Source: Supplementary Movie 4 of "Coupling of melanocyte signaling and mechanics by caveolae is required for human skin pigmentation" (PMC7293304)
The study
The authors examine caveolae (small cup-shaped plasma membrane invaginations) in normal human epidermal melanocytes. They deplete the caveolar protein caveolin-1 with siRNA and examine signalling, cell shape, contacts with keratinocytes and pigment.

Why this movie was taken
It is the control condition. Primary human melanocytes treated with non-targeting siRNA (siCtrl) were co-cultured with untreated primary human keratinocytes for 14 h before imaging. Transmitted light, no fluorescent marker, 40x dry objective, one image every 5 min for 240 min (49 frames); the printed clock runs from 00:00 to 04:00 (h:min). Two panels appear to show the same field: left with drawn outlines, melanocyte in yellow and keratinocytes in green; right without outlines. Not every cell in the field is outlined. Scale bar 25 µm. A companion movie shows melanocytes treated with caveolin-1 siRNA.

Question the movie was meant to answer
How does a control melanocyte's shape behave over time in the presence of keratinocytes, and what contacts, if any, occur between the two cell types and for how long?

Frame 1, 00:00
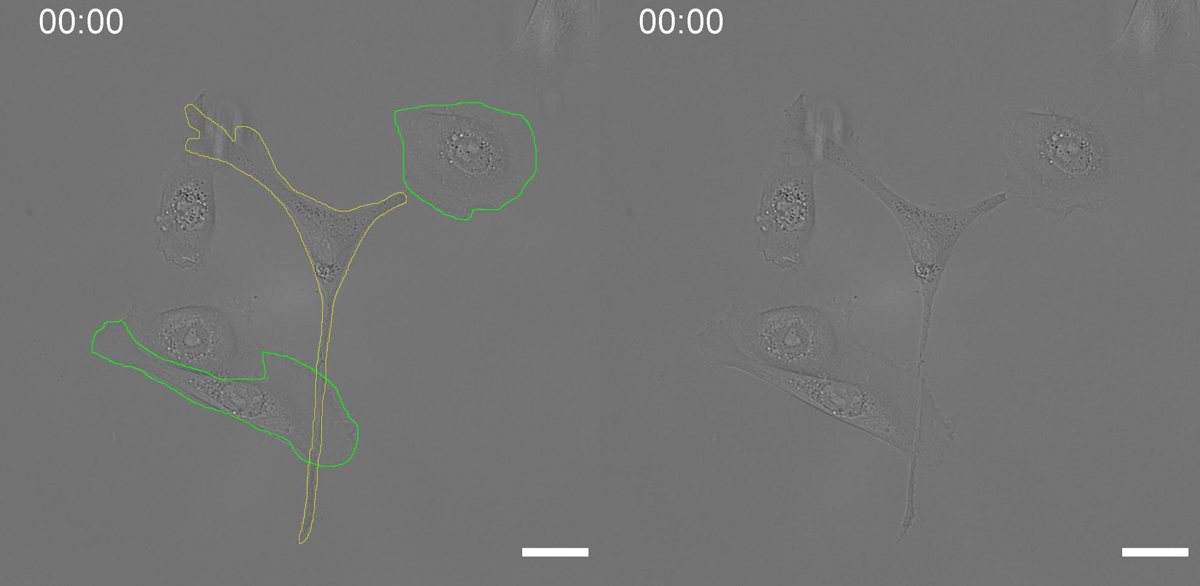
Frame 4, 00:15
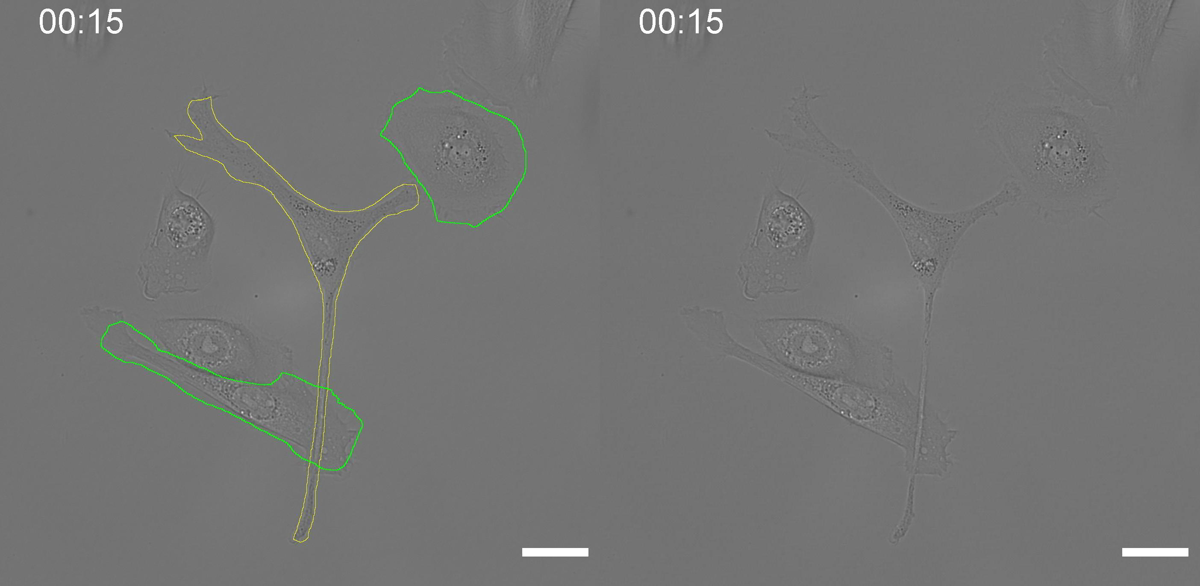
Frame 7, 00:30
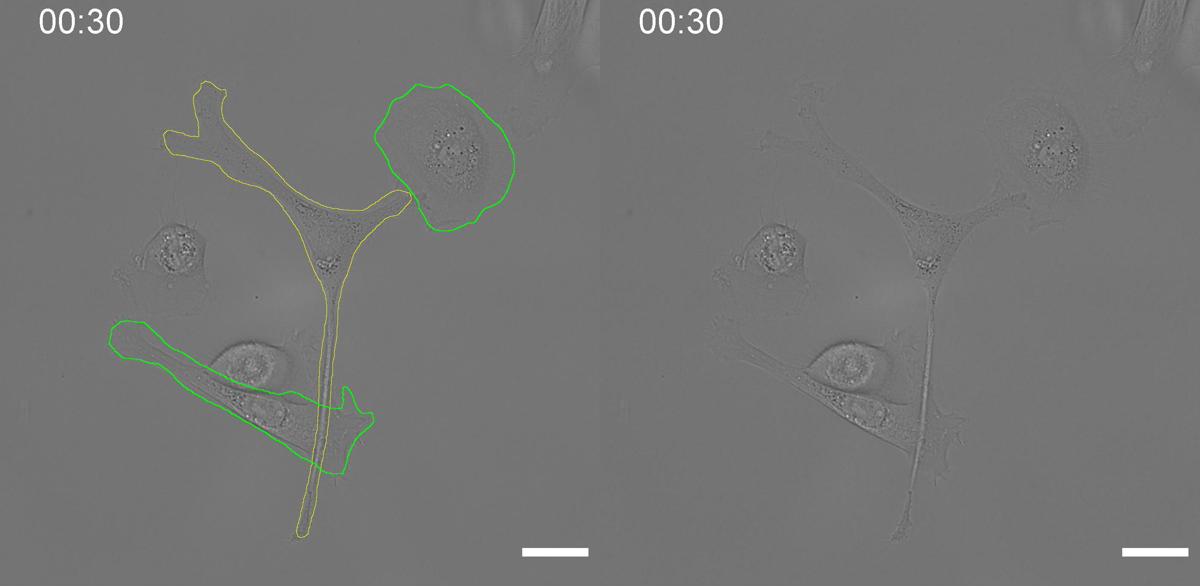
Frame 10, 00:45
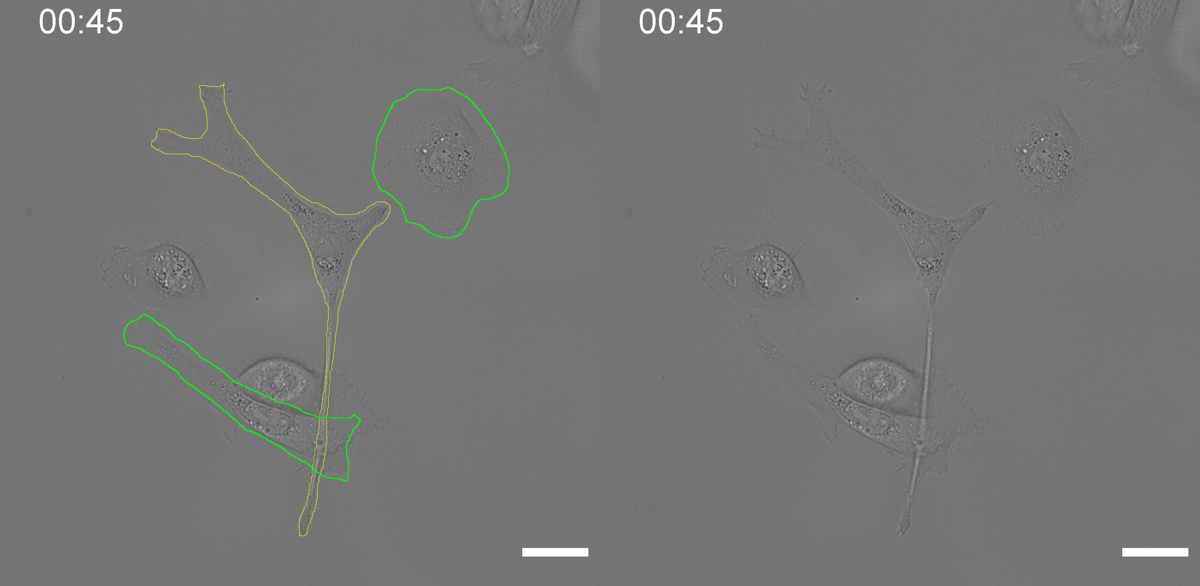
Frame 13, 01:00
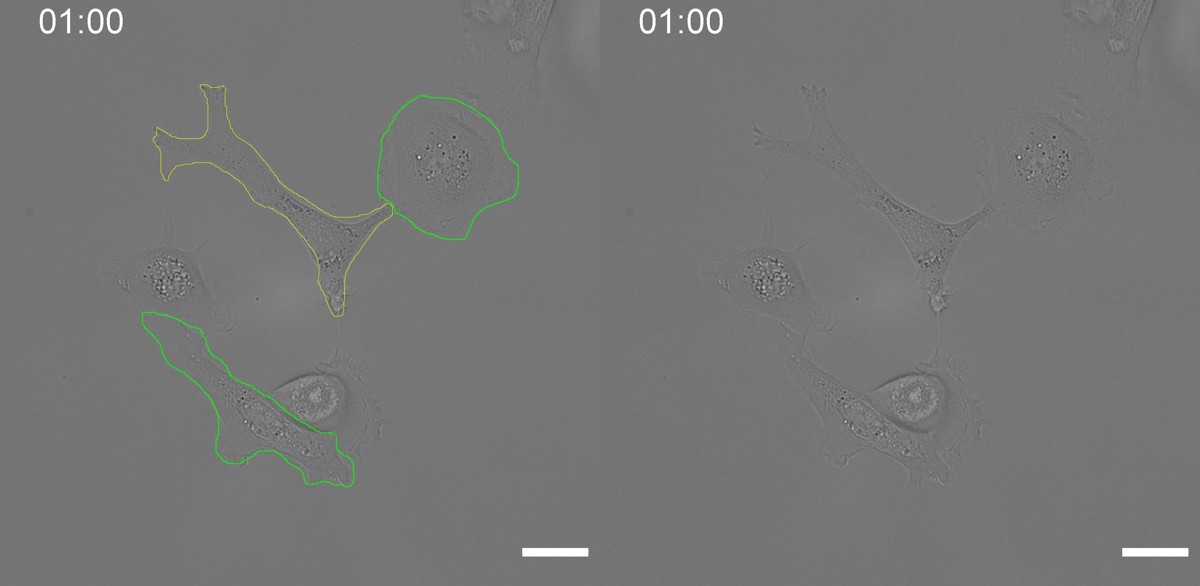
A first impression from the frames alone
The dendrite shaft becomes refractile first where a keratinocyte crosses it, about 30 min before it recoils. Seen: the shaft gains contrast first at the keratinocyte crossing (by 00:15), then nearer the cell body (by 00:30), then beyond the crossing, while its length barely changes. The splayed foot narrows and the dendrite recoils about 60 µm between 00:50 and 00:55. Inference: loss of dish adhesion may start at the crossing and spread both ways before the tip fails, so the release would be prepared locally by the keratinocyte rather than starting at the tip. Alternatives are keratinocyte lamella lifting or covering the shaft, a change in focus, or cell-wide contraction that shows first there. Rounding up before retraction could also mark microtubule or adhesion loss inside the dendrite.

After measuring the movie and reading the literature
Dendrite rounds up where a keratinocyte crossed it
In one filmed pigment cell, the stretch of a long arm that a skin cell had been lying across turned into a round bright cord about half an hour before the still-attached tip let go and the arm snapped back; whether the skin cell caused this is untested.

What cannot be settled comes first. Dish adhesion, height and cause were not imaged. There is one crossed dendrite, and the one uncrossed dendrite seen to recoil (Movie 2) also let go within a 5-min interval. A keratinocyte is therefore not needed for recoil.

Within that limit, this control melanocyte shows a clear order of events. A long dendrite lies across a flat keratinocyte lamella, thin and granular. In the first 15 minutes the crossed stretch is slightly brighter than the rest, but this early signal is weak: one trace puts it well over threshold at 00:15, another does not. At 00:20 a strong change appears. The shaft becomes a bright round cord with dark flanks, at two to three times any control value. It spans almost exactly the stretch the lamella had covered in the first two frames. Over the next ten minutes it lengthens by about 11 µm towards the body, and by 00:40 about 8 µm towards the tip. The foot keeps its place and width until 00:45, narrows at 00:50 and has gone by 00:55, a recoil of about 65-70 µm.

This is not focus drift, since the rest of the cell keeps its contrast and the right arm does not brighten. Nor is it only a lens effect of the keratinocyte, because about 20 µm of the cord lies on bare dish at 00:20.

The keratinocyte thickens and withdraws its upper lamella at the same time. That fits mechanical freeing of the shaft. It also fits uncovering of a shaft that was never firmly attached there, though later rounding outside the old footprint is not explained by uncovering. Cell-autonomous rounding of the thinnest part remains open. The Movie 2 dendrite thinned without becoming bright-cored, but that is one against one at a different zoom.

The paper reports that control dendrites extend and retract with or without contact; Fig. 3 plots contact durations and outlines, and neither figure nor text describes this order. The nearest opened paper shows adhesion loss promoting further loss and rounding in detaching HeLa cells; retraction after keratinocyte contact is known at leading edges. What is left as new is the place: mid-shaft, at a crossing, with the tip failing last.

Verdict: the sequence is real in 1 of 1 dendrite, with a stepwise rather than point-spreading start. Mid-shaft release before tip failure is somewhat more likely than not (0.55); keratinocyte causation is untested (about 0.3). Interference reflection imaging of crossed and uncrossed dendrites would decide.

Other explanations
1. Cell-autonomous tension or cytoskeletal loss rounds the thin mid-shaft first; crossing coincidental. For: 1 of 1 uncrossed recoil in Movie 2; shaft already narrow in frame 1. Against: Movie 2 dendrite stays dark-cored, 10-px mean RI at most 11 and no stretch over 12, though at different zoom and perhaps display scaling; step matches the old footprint. About 0.35.
2. Uncovering: the shaft was already round or suspended where the keratinocyte lay and only became visible when the lamella withdrew. For: frame 5 bright span matches frames 1-2 footprint, and withdrawal is simultaneous. Against: rows 325-353, outside that footprint and flat in frames 1-3, also become bright by frame 7; covered rows about 415-470 brighten too while still crossed. About 0.25, stronger than I first judged.
3. Local lens effect of the thickening keratinocyte. Against: bare-dish stretch and the retracting stub are bright. About 0.05 alone.
4. Global focus drift: against, a check. Below 0.03.
5. Tip-first failure: foot unchanged to frame 10; invisible weakening remains possible.
6. Second, unoutlined keratinocyte triggers the final release: its lamella nears the shaft at frames 6-7 and its body reaches it at frames 10-11. Too late for the step at 00:20; possible for the last step.

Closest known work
Nearest opened: PMC10165398. Same: partial loss of substrate adhesion leads to actomyosin remodelling, further adhesion loss, rounding and retraction fibres. Differs: HeLa, mainly enzymatic detachment, whole cell, no neighbour. Left as new: one melanocyte dendrite whose mid-shaft rounds at a keratinocyte crossing while its tip holds.
PMC6589087 (opened): fibrosarcoma cells retract their leading edge after contact with HaCaT keratinocytes (EphB2/ERK). Same: retraction after keratinocyte contact. Differs: leading edge, not mid-shaft.
PMC3791455 (opened): macrophage lamellipodium protrudes under a bacterium and breaks its surface contacts, shown by IRM and confocal. Same: lifting by a lamellipodium, which is only inferred here. Differs: a bacterium, not a cell process.
PMC3425493 (opened): melanocyte process retracts after melanosome transfer in co-culture. Differs: tip contact, hundreds of minutes.
PMC13342227 and PMC5478281 (not opened; abstracts): neurite detachment forces; axon shaft zippering under tension.

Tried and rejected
Went against the reading: (a) 1 of 1 uncrossed recoil in Movie 2; (b) frame 5 bright span equals the earlier keratinocyte footprint rather than growing from a point; (c) the frame 4 patch falls below threshold in the third trace; (d) crossed stretch already slightly bright in frames 1-2; (e) upper-left arm sampling reaches 95th percentiles of 12-13 in frames 2, 6 and 8, on rough lines that may include body texture; (f) the bodyward 20-25 µm 'beyond the crossing' of my first report includes shaft that had been crossed minutes earlier; the never-crossed part is about 11-14 µm.
Failed measurements: a check centreline slipped to the shaft edge, so frame 11 in a check is invalid (replaced); the lateral-bend and dust-drift tests failed; the tip finder locked on other features in frames 11-14, so recoil distance is by eye. 'Left K' and 'upper-left dendrite' contrast boxes fell as objects moved out and are not focus controls.
Not informative: Movie 5, broad overlaps and no recoil in sampled frames but no thin crossing; Movie 3, no crossing in sampled frames. The right dendrite along a keratinocyte edge does not brighten (RI 1-7) but is edge contact, not a crossing. Movies 1, 6, 7 not opened (tomography, burst assay).

